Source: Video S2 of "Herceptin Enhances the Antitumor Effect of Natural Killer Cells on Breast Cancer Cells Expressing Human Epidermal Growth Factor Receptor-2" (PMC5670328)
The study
The authors expand NK cells from the blood of breast cancer patients for 15 days with IL-2 and IL-15, in flasks pre-coated with Herceptin (anti-HER2 antibody), control IgG1 or PBS only ("blank"), and compare the NK cells' growth, killing, migration and adhesion to target cells.

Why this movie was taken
It is the blank group (cytokines only, no antibody coating) of the live-imaging comparison; companion movies show Herceptin-treated and IgG1-treated NK cells with targets, and Herceptin-treated NK cells alone. Target cells are SK-BR-3, a HER2-positive human breast cancer line, labelled with a carboxyfluorescein dye (larger, green). NK cells are unlabelled and smaller. They were mixed at 40 NK cells per target in a glass-bottom dish, without IL-2, at 37°C. Single panel, 40× objective. The methods say one image every 30 s for up to 2 h; the file has 120 frames, so the interval between frames and the span covered are uncertain. No clock or scale bar is visible in the two frames checked.

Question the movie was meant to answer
How do NK cells expanded without antibody behave around HER2-positive target cells, in shape, movement and contact with the targets?

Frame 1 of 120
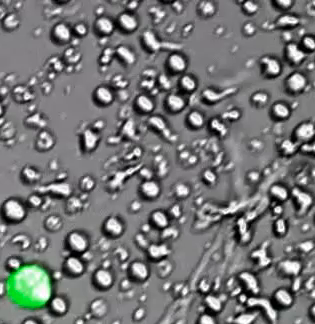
NK cells kill by touch: they crawl by actin-driven protrusion at the front, with a trailing uropod behind, and on meeting a target they weigh activating against inhibitory receptor signals. If activation wins, LFA-1 adhesion firms the contact into a synapse, and perforin and granzymes are released onto the target. These cells were expanded with IL-2 and IL-15 alone, so with no Herceptin supplied to link HER2 to CD16, any attack on the SK-BR-3 cell should rely on natural receptors such as NKG2D. The movie tests how well such cells search, hold and kill.

At the start, the NK population is mixed. Many cells are round and refractile, either resting or not yet attached, while a minority are already polarised, with a broad body drawn into a narrow extension that suggests migration, though one frame cannot show movement or which end leads. Small, granular bodies among them are probably dying cells and fragments, common after long culture. The single SK-BR-3 cell in view is rounded and retains its carboxyfluorescein, so its membrane is probably still intact. Two small cells, probably NK cells, abut it on opposite sides without visibly flattening or spreading against it, so these may be chance contacts and not synapses.

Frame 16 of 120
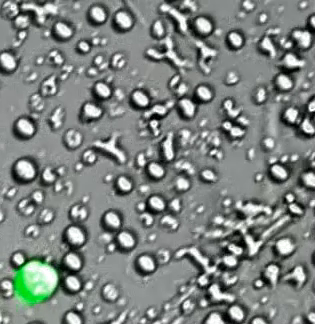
The NK cells split into two behaviours, and most of the activity is away from the target. The polarised minority is motile: these cells lengthen, bend and fork, and some now carry two or three arms. One tailed cell between the target and the strand bundle branches, then crawls onto the strands and stays there, bending into an L. Such rapid remodelling suggests actin protrusions competing to lead while myosin II retracts the losers, probably a search without a stable front. The strands, probably debris or released DNA, are not fixed either: between frames 14 and 15 they abruptly rearrange with the cells on them.

Round cells largely stay round. Some shift position without polarising, so they may be carried passively.

At the SK-BR-3 cell, the small upper neighbour detaches by frame 6, sits clear of the target and touches again by about frame 15. The lower round neighbour slides around the flank without flattening and now sits beside it, next to another round cell. Contacts that break and re-form like this are loose, with LFA-1 probably not firmly engaged. The target keeps its dye, with no blebbing or lysis visible, so no attack is evident yet.

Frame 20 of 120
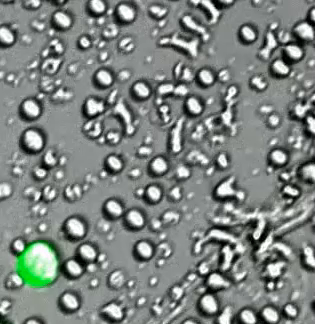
The motile NK cells keep reshaping from frame to frame, and at least one now holds a clear front. Just above the strand bundle, a cell crawls away with its broad body leading and a small knob trailing, shortening, stretching and shortening again. This is probably actin-driven protrusion followed by myosin II retraction of the uropod, so a search without a stable front fits only some cells. Others among the strands still bend and branch. The strands realign as those cells rearrange, most clearly between frames 18 and 19, so they are a loose foothold; whether the cells pull them or flow moves both is not shown.

Most round cells and the SK-BR-3 target shift together, which points to field drift, not crawling. Relative to the target, one round cell beside it moves away, and the small lower neighbour slides toward its underside. The other contacts persist without visible spreading. The target stays round and dye-filled, so sustained adhesion or killing is still not evident.

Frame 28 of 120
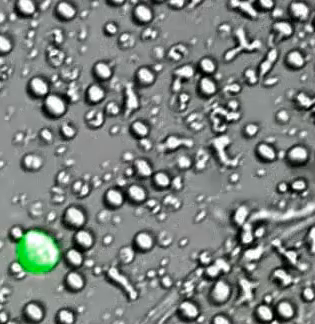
The round pool can break symmetry: a nearly round cell between the target and the strands abruptly stretches into a bent rod, probably as cortical actin reorganises and gives it two different ends. It makes little headway and does not head for the SK-BR-3 cell, so this is polarisation without clear migration so far. The cell above the strands keeps crawling away from them and ends more than a cell diameter farther off, forked into arms, so its stable front has been traded for competing protrusions.

The strands' loose ends gather into a single ribbon as motile cells crowd at its tip. Those cells are probably pulling on it, though flow could contribute.

Round cells now form a row along the target's flank, perhaps through NK–NK adhesion or passive packing. None visibly flattens on the target, its two small neighbours persist, and it stays round and dye-filled, so killing is still not evident.

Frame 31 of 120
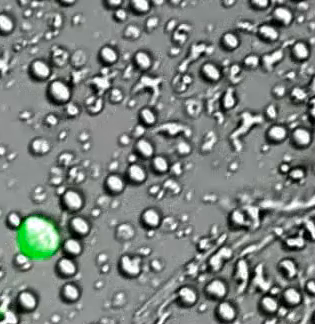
Polarisation is proving reversible. The cell that stretched into a bent rod between the target and the strands curls into a crescent, then contracts into a notched, nearly round body, with almost no net movement relative to the SK-BR-3 cell. Its stretch was a brief trial, probably ended when cortical myosin II retracted the extension. Farther above the target, a round cell does the opposite, first denting, then becoming angular, then spiky with several short arms. Its neighbour turns from a rod into a three-armed form, so protrusions are still competing.

At the target, the row of round cells edges slightly closer and a fifth joins its lower end, without visible polarisation, so passive packing remains plausible. The small lower neighbour slides farther beneath the target, the upper one stays, and the target remains round and dye-filled, with no sign of killing. Drift has brought in a second labelled body, with irregular cells against it, but too little shows to judge an attack.

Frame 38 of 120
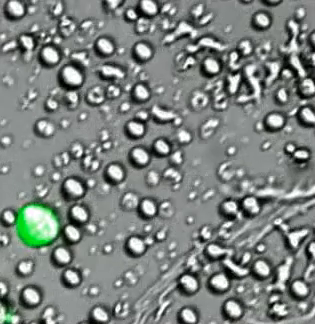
Competing protrusions are resolving into directed crawling in some NK cells. The three-armed cell above the target draws out into a spindle and travels about two to three cell diameters, away from the SK-BR-3 cell; probably one actin-rich front won while myosin II withdrew the other arms. A large branched cell beyond it also appears to join a cluster of elongated cells away from the target. The spiky cell, by contrast, compacts almost to round before stretching into a rod, without comparable travel.

At the strands, an irregular cell at the ribbon's tip quickly rounds up, yet the ribbon persists, so its shape does not depend on continued pulling by that cell.

At the target, the small lower neighbour separates from the underside and the upper one slides down the flank, favouring loose contacts over stable synapses. The row of round cells changes little, and the target remains round and dye-filled. The second labelled body is patchy, but too little is visible to call it lysis.

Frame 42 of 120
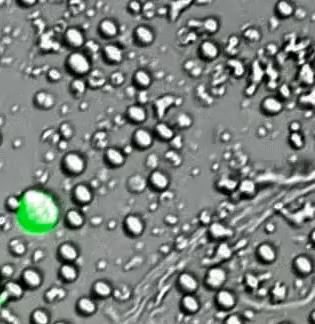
Polarity keeps switching in the motile NK cells, and little of it becomes travel. The rod-shaped cell above the target folds into a hook, then withdraws into a notched, nearly round body, probably as myosin II pulls in its losing end. A second rod, lodged beside a small group of round cells, bends and becomes three-armed on the spot. The spindle that had travelled re-forks and compacts near the edge of view, gaining little more ground, so its directed crawling may have been a brief bout between rounds of competing protrusions. Near the strands, two compact cells turn angular and spiky, while a rod beneath them forks.

At the SK-BR-3 cell, the row of round cells splits: the lower two slide away from the target together, still shape-stable, leaving a gap below the upper pair. That fits loose packing rather than LFA-1-anchored contacts, though the departing pair may stick to each other. The small cell on the opposite side moves tighter against the target but does not visibly spread, so a synapse is possible, not shown. The target stays round and dye-filled, without blebbing.

The second labelled body behaves differently: an elongated, then compact cell lies against its dye-filled edge. That may be a real engagement, but most of the body is out of view.

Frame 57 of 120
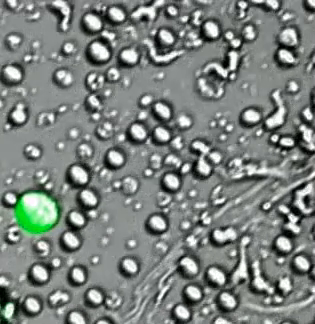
Shape change and travel are partly uncoupled in these NK cells. The two spiky cells at the tip of the upper strand ribbon round up, then leave it together, staying paired as they turn angular again and reach other round cells; whether they crawl or are carried is unclear. Below the strands, a forked cell repeatedly shortens, bends and stretches, ending as a long, thin process on a broad base, but it goes almost nowhere, probably because its tip stays attached while myosin II cycles the body between contraction and extension. A rounded cell on the strands becomes two-lobed, which could be early cytokinesis or just another bend.

The firmest engagements are not on the followed target. The three-armed cell above it moves to an unlabelled granular patch about two NK diameters wide, lies along it from about frame 48 and arches over it by frame 55. The patch is probably a broken cell or clumped debris, and a second cell joins there. Irregular cells also keep changing shape against the second labelled body, whose dye is still visible.

At the SK-BR-3 cell, the departed pair splits and one member rejoins the flank, closing the row to four. The small cell opposite backs off slightly, arguing against a maturing synapse. The target remains round and dye-filled, without blebbing.

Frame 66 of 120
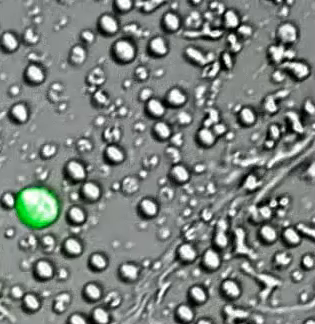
Some NK cells now turn repeated reshaping into travel, but not toward the target. Below the strands, the long-process cell bends, stretches and crawls nearly two cell diameters from its round neighbours. Its broad base leads and the thin process trails, as if myosin II were freeing a sticky uropod; it ends branched. A nearby three-armed cell moves the opposite way, so flow alone cannot explain both. Another works its way in among the strands, which may give it traction. The two-lobed cell curls into a hook and straightens without splitting, which argues against cytokinesis.

The second labelled body gives the first hint of target damage. More of it comes into view around frames 60–62, crowded by irregular cells, yet its dye is weak and diffuse, at most about a third of the strongest signal seen in frames 37–50, while the followed target's signal holds. It may have leaked dye through a damaged membrane, but focus or an unseen brighter part could mislead. It then leaves view.

At the SK-BR-3 cell, the lowest round cell in the row slips away again while the others barely change; the small cell opposite regains contact without spreading. This target remains round and dye-filled, so stable adhesion and killing are still not evident on it.

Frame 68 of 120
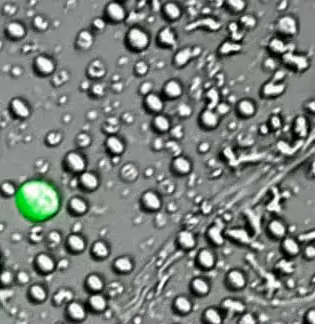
The motile NK cells are spending this short interval on shape change more than travel, and the strands seem to give some of them purchase. The compact cell lodged among the strands opens into three arms within one frame, then becomes a short rod at the end of a bright ribbon. The line running from it is mostly strand and not its own process, so the cell is probably using the strand as an adhesive edge, though chance alignment is possible. Just below, a forked cell gathers into a wedge with a thin tail and comes up against a rounder neighbour, while a compact cell beside it stretches into a fork. The long-process cell folds into a zigzag and straightens almost in place, so its crawl was another brief bout.

Far above the target, a round cell turns notched and angular, probably an early cortical break in symmetry that may not last.

At the SK-BR-3 cell, the neighbours barely move and none spreads; the target stays round and dye-filled, so activity nearby still does not translate into attack.

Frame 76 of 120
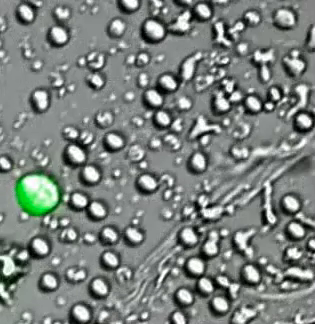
Two motile NK cells meet below the strands and part without forming a lasting pair. They touch end to end, stay linked by a thin arm, then separate: one crawls to the frayed strand ends, while the other draws out into a thin rod from a strand tip. The strands probably give adhesion, but neither encounter nor foothold yields lasting polarity. The nearby wedge lengthens, forks and compacts with little travel. The cell that sat at the end of the bright ribbon appears to leave it and becomes three-armed above the strands, while the ribbon stays behind.

At the SK-BR-3 cell, the small cell opposite the row slides around and separates, further evidence against a stable synapse. A round cell packs against its neighbour in the row, not against the target, which stays round and dye-filled.

Drift returns the second labelled body, probably the same one. A broad part is now visible, with irregular cells packed against it, and its dye is still weak while the followed target's is not. Together with its brighter signal earlier, that fits a target that has lost dye and may be dying; defocus or unseen regions remain alternatives, and no moment of lysis was seen.

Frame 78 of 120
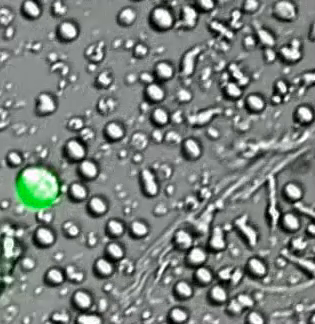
Adhesion to the strands now changes how individual NK cells deform. The bright cell at the frayed ends first branches, then draws into a pale, thin wedge across the strand tips, probably spreading on them by actin protrusion. The rod beside it keeps one end on a strand tip while its bulk shifts and its free end tapers to a point, as expected if adhesion holds one pole while the cortex moves the rest. Away from the strands, the three-armed cell contracts and then re-extends as one thick rod, with little travel.

A round cell between the target and the strands stretches into a capsule, so the round pool can still break symmetry, perhaps again only briefly.

At the SK-BR-3 cell, the row barely changes. A small cell, probably the one that separated, approaches again, but nearby round cells shift similarly, favouring passive transport over homing. The target remains round and dye-filled, with no killing evident.

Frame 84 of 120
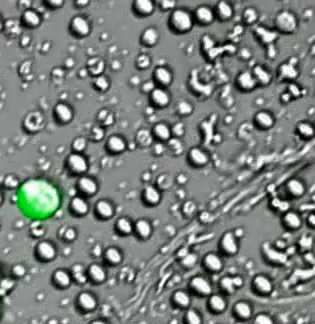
Contact with the strands seems to hold one end of an NK cell without fixing its shape. The rod on a strand tip keeps its end there for several frames, then thickens, buckles beside a round neighbour and collapses into a short bent body close to that point. This probably means myosin II reels the cortex in faster than the adhesion lets go. The cell spread across the frayed ends pulls back, elongates along them and becomes hard to tell from strand material, so its spreading was transient. Nearby, the thick rod bends, forks and shortens to a crescent, gaining a little more than a cell diameter, still away from the SK-BR-3 cell.

The capsule-shaped cell lengthens into a bent rod, then contracts almost to round near where it began, another aborted symmetry break. Farther above the strands, an elongated cell lies along an unlabelled granular patch and curls around its edge, probably held by adhesion to dead-cell material.

At the target, a small cell touches the upper flank, slides around it and loosens within a few frames, too brief and shape-stable to suggest a synapse. The row's lowest cell edges outward. The target stays round and dye-filled, with no killing evident on it; the patchy labelled body largely leaves view unresolved.

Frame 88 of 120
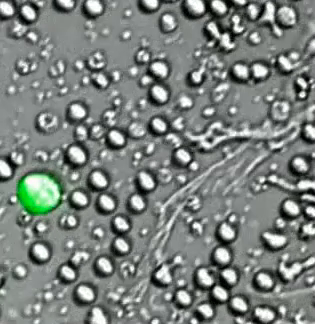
The strands prove a movable foothold: at frame 87 they blur while nearby cells stay sharp, so the bundle itself sweeps or lifts, and by frame 88 it is bowed and split, with one ribbon swung up to the forked cell above it. That cell had become three-armed, then drawn out a long tail, and is now hard to separate from the ribbon. It may have pulled on the ribbon, but a sudden release of tension or flow is equally plausible, since bulk strands move too.

The bent cell held at a strand tip first re-extends a long arm. When the strands leave, the arm stays out, so strand tension cannot be all that holds it; its cortex or another adhesion probably contributes. Below, the crescent shortens to a wedge, a forked cell rounds up, and another spreads along strands before compacting, probably by myosin II contraction.

At the SK-BR-3 cell, a tapered cell appears beside the far flank around frame 86 but rounds up and lies farther off by frame 88 without visibly spreading on it. The row loosens as one round cell moves outward. The target stays round and dye-filled, so killing is still not evident on it.

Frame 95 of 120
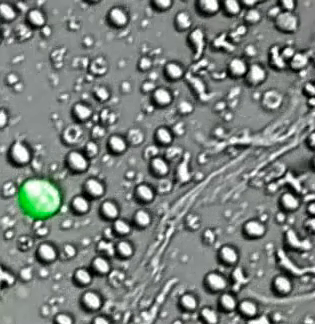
Release from the strands now gives one NK cell a brief run. The cell I could not separate from the ribbon gathers at its tip, stretches off it and crosses roughly two cell diameters toward the round cells, then rears into a wedge with a thin tail. The ribbon largely holds its line after the cell leaves, so that cell's pull is not needed to keep it there. A round cell in its path is displaced toward its neighbours, perhaps pushed.

The arm that outlasted the strands' departure was temporary: that cell shortens and becomes spiky, probably as myosin II retracts one pole while several actin protrusions compete. A round cell in the lower cluster also turns triangular, then star-shaped, without leaving, whereas another draws out thinly along the lower strands.

At the SK-BR-3 cell, the large cell near its upper side stays mostly round without clearly touching, then draws out a small tip facing away, an early sign of polarity not directed at the target. The row barely changes. The target stays round and dye-filled, with no killing evident.

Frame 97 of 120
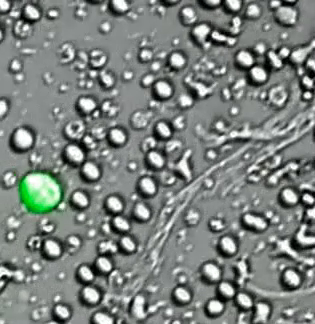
The motile NK cells are again spending their effort on shape, and the run off the ribbon has already stalled. The wedge that ended that run splits its tail into two arms while its opposite end tapers toward the strand edge, and it stays in place. Actin protrusions are probably competing again around a local attachment. Above it, a tailed cell draws in its process and thickens beside a branched neighbour that becomes a rod, while the elongated cell below them shortens into an angular body. The thin cell on the lower strands also gathers into a compact form, as expected if myosin II contracts it. Beyond the upper round pair, a rounded cell stretches into a wedge.

At the SK-BR-3 cell, the upper round cell of the flanking pair slips away to join another round cell without polarising, which suggests passive movement. The large cell above the target is teardrop-shaped for a frame, its tip pointing away, then rounds up again: a short-lived polarity with no homing. The target stays round and dye-filled, with no killing evident.

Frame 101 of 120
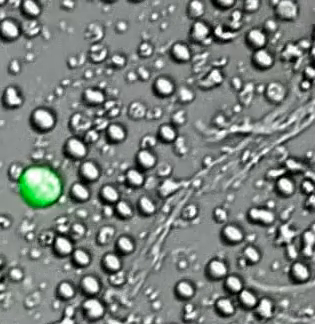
The NK cell at the strand edge turns its stalled shape changes back into a short crawl, this time along the strands. Its two-armed wedge gathers into a lobed body, stretches into a crescent, branches across the nearest strands, then settles as a broad body with a tapered tip on them, a little over one cell diameter from its start. Probably its arms probe for adhesion and one holds while myosin II draws the body in. The bundle's smooth edge becomes kinked there, consistent with traction, though flow could do the same. Elsewhere a branched cell below the strands nearly rounds up, while a round cell beyond the target turns triangular, then notched.

At the SK-BR-3 cell, the flanking pair closes up again without polarising, so the earlier separation was just another loose rearrangement. A small cell reaches the opposite flank without visible spreading, while the large round cell above shifts away. The target stays round and dye-filled, with no killing evident.

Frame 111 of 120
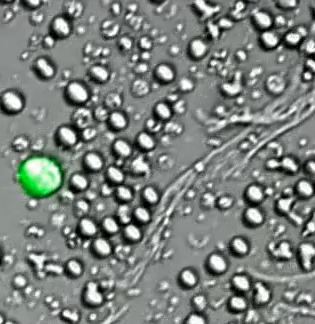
The NK cell that had settled on the strands lets go and crawls about one and a half cell diameters toward the SK-BR-3 side, so motile cells do not only move away from the target. It becomes a forked rod, bends, then shortens and finishes as a spiky body tucked against round NK cells. Probably myosin II frees its rear and gathers it up once that barrier blocks the front. Several round cells stand between it and the target, so homing cannot be inferred. Below the target, a newly elongated cell curls into a U and then branches, gaining perhaps a cell diameter. Above the strands, the cell beside the granular patch zigzags, stretches and shortens with little travel.

Meanwhile the round cells gather between the target and the strands: an approximate count of round bodies there rises from about 18 to 22, while the field as a whole holds nearly steady. They close gaps without polarising, suggesting passive collection against the strand bundle, perhaps helped by NK–NK adhesion, and not recruitment onto the target.

At the SK-BR-3 cell, the small neighbour on the opposite flank slides off, while a granular one lingers at its underside without visible spreading. The target stays round and dye-filled, with no killing evident.

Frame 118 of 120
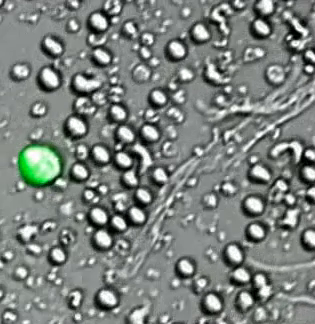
Polarity is still being gained and lost across the NK population. The spiky cell stalled among round NK cells stretches into a thick rod, gathers into a wedge, then lengthens again and ends as a crescent curved around a round neighbour. It has gained almost no ground, so actin protrusion is probably being steered into gaps by its neighbours. Below the target, the branched cell compacts, extends as a long rod, then snaps back within about a frame, probably by myosin II contraction, with modest net travel.

Switching runs both ways: a lobed cell lower down rounds up and stays round for several frames, while a large round cell above the target notches and becomes bean-shaped. Round is therefore a reversible state for some cells.

At the SK-BR-3 cell, the nearest round cell keeps a narrow gap, the granular one persists at the underside without spreading, and another small one slips into the space beside the flank. The target stays round and dye-filled, so neither stable synapse nor killing is evident, though early receptor signalling would be invisible here.

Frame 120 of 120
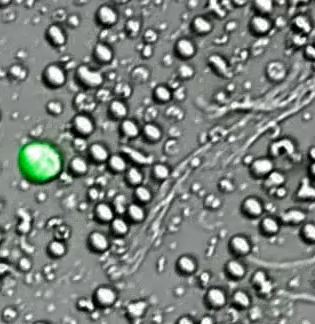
The NK cells end the movie still trading shapes, with no evident synapse on the followed target. The crescent wedged among round NK cells straightens within one frame, then thins into a tapered spindle lying in the gap between them with little net travel, suggesting that neighbours help shape it while actin and myosin II keep remodelling its cortex. Below the strands, a long arched cell quickly draws in its arm and becomes a compact horseshoe, probably by myosin II contraction. Above the strands, an irregular cell smooths into a rod. The bean-shaped cell above the target curls more tightly, then partly reopens, so its broken symmetry has persisted without becoming a crawl.

At the SK-BR-3 cell, the nearest round cell stays beside the flank without flattening, and the granular neighbour remains below it. The target is still round and dye-filled. In this field, antibody-free NK cells were motile, and contacts on the one fully followed target stayed loose without visible killing. The second labelled body, crowded by irregular cells and dimmer when it returned, may have been attacked, so the movie cannot show that these cells lack cytotoxicity.

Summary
NK cells kill by contact: they polarise through actin and myosin II, adhere to a target and, if activating signals win, release perforin and granzymes. Here a motile minority kept reshaping among mostly round cells. Times are frame numbers; at the stated 30 s interval, 120 frames would span about an hour, but that is unconfirmed.

By frame 16, polarised cells were forking and bending. One brief stretch reversed by frame 31. Short crawls followed: away from the target (frames 31–38), off a strand ribbon (88–95) and toward the target's side (101–111). Cells gathered on, pulled away from and left the strands, which moved abruptly around frames 15 and 87–88. Round cells collected between target and strands, from about 14 in frames 41–56 to 22 in 105–120 by an approximate count, without polarising toward the target.

Round neighbours of the followed SK-BR-3 cell slid, separated and repacked without visibly spreading on it. It stayed round and dye-filled through frame 120. A second, partly visible labelled body was crowded by irregular cells and lost brightness between about frames 50 and 60. Whole-field drift of about two and a half target diameters contributed to apparent movement.

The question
The movie answers this partly. NK cells expanded without antibody were mixed in shape: many stayed round, while others became rods, forks or hooks and rounded again (frames 28–31, 111–118). Movement came in short bouts without consistent direction toward the target (31–38, 57–66, 88–95, 101–111). In other work, IL-2-activated human NK cells also alternated between arrest and migration, spending on average 71% of their time arrested (PMC3945532). Contacts with the followed target were loose: neighbours left and returned (6–15) or slid away (38, 42, 76), and none visibly flattened into a synapse. In the companion Herceptin movie, by contrast, elongated and irregular NK cells crowd the labelled target for most of its time in view; single fields make this suggestive only. With one fully followed target and no killing marker, the movie cannot establish low cytotoxicity, and the second labelled body argues for caution.

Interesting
First, that second body was bright in frames 37–50 but weak and diffuse at 60–62 and again at 76–79, at most about a third of its earlier peak, while the followed target held its signal. Dye loss after NK attack would explain it; so could defocus or a brighter part outside the field. Confidence is low to moderate. A wider field with a death dye and a caspase reporter would decide.

Second, motile cells repeatedly engage material other than the followed target: the strands (frames 78, 101) and an unlabelled granular patch, which one cell lay along and arched over (48–57) and a cell lay against for long stretches later (68–98). The material could be released DNA or dead-cell remains that supply traction, or even divert cells from targets. I am fairly sure of the association, unsure of its cause. DNA staining, DNase and fluorescent beads to track flow would test it.

Third, polarity is reversible and often uncoupled from travel (frames 28–31, 111–120). This could reflect weak adhesion or unstable front–rear signalling. I am confident in the reshaping, not the mechanism, nor that every irregular cell is an NK cell. CD56 labelling, an actin reporter, LFA-1 ligand coating and ROCK inhibition would help.

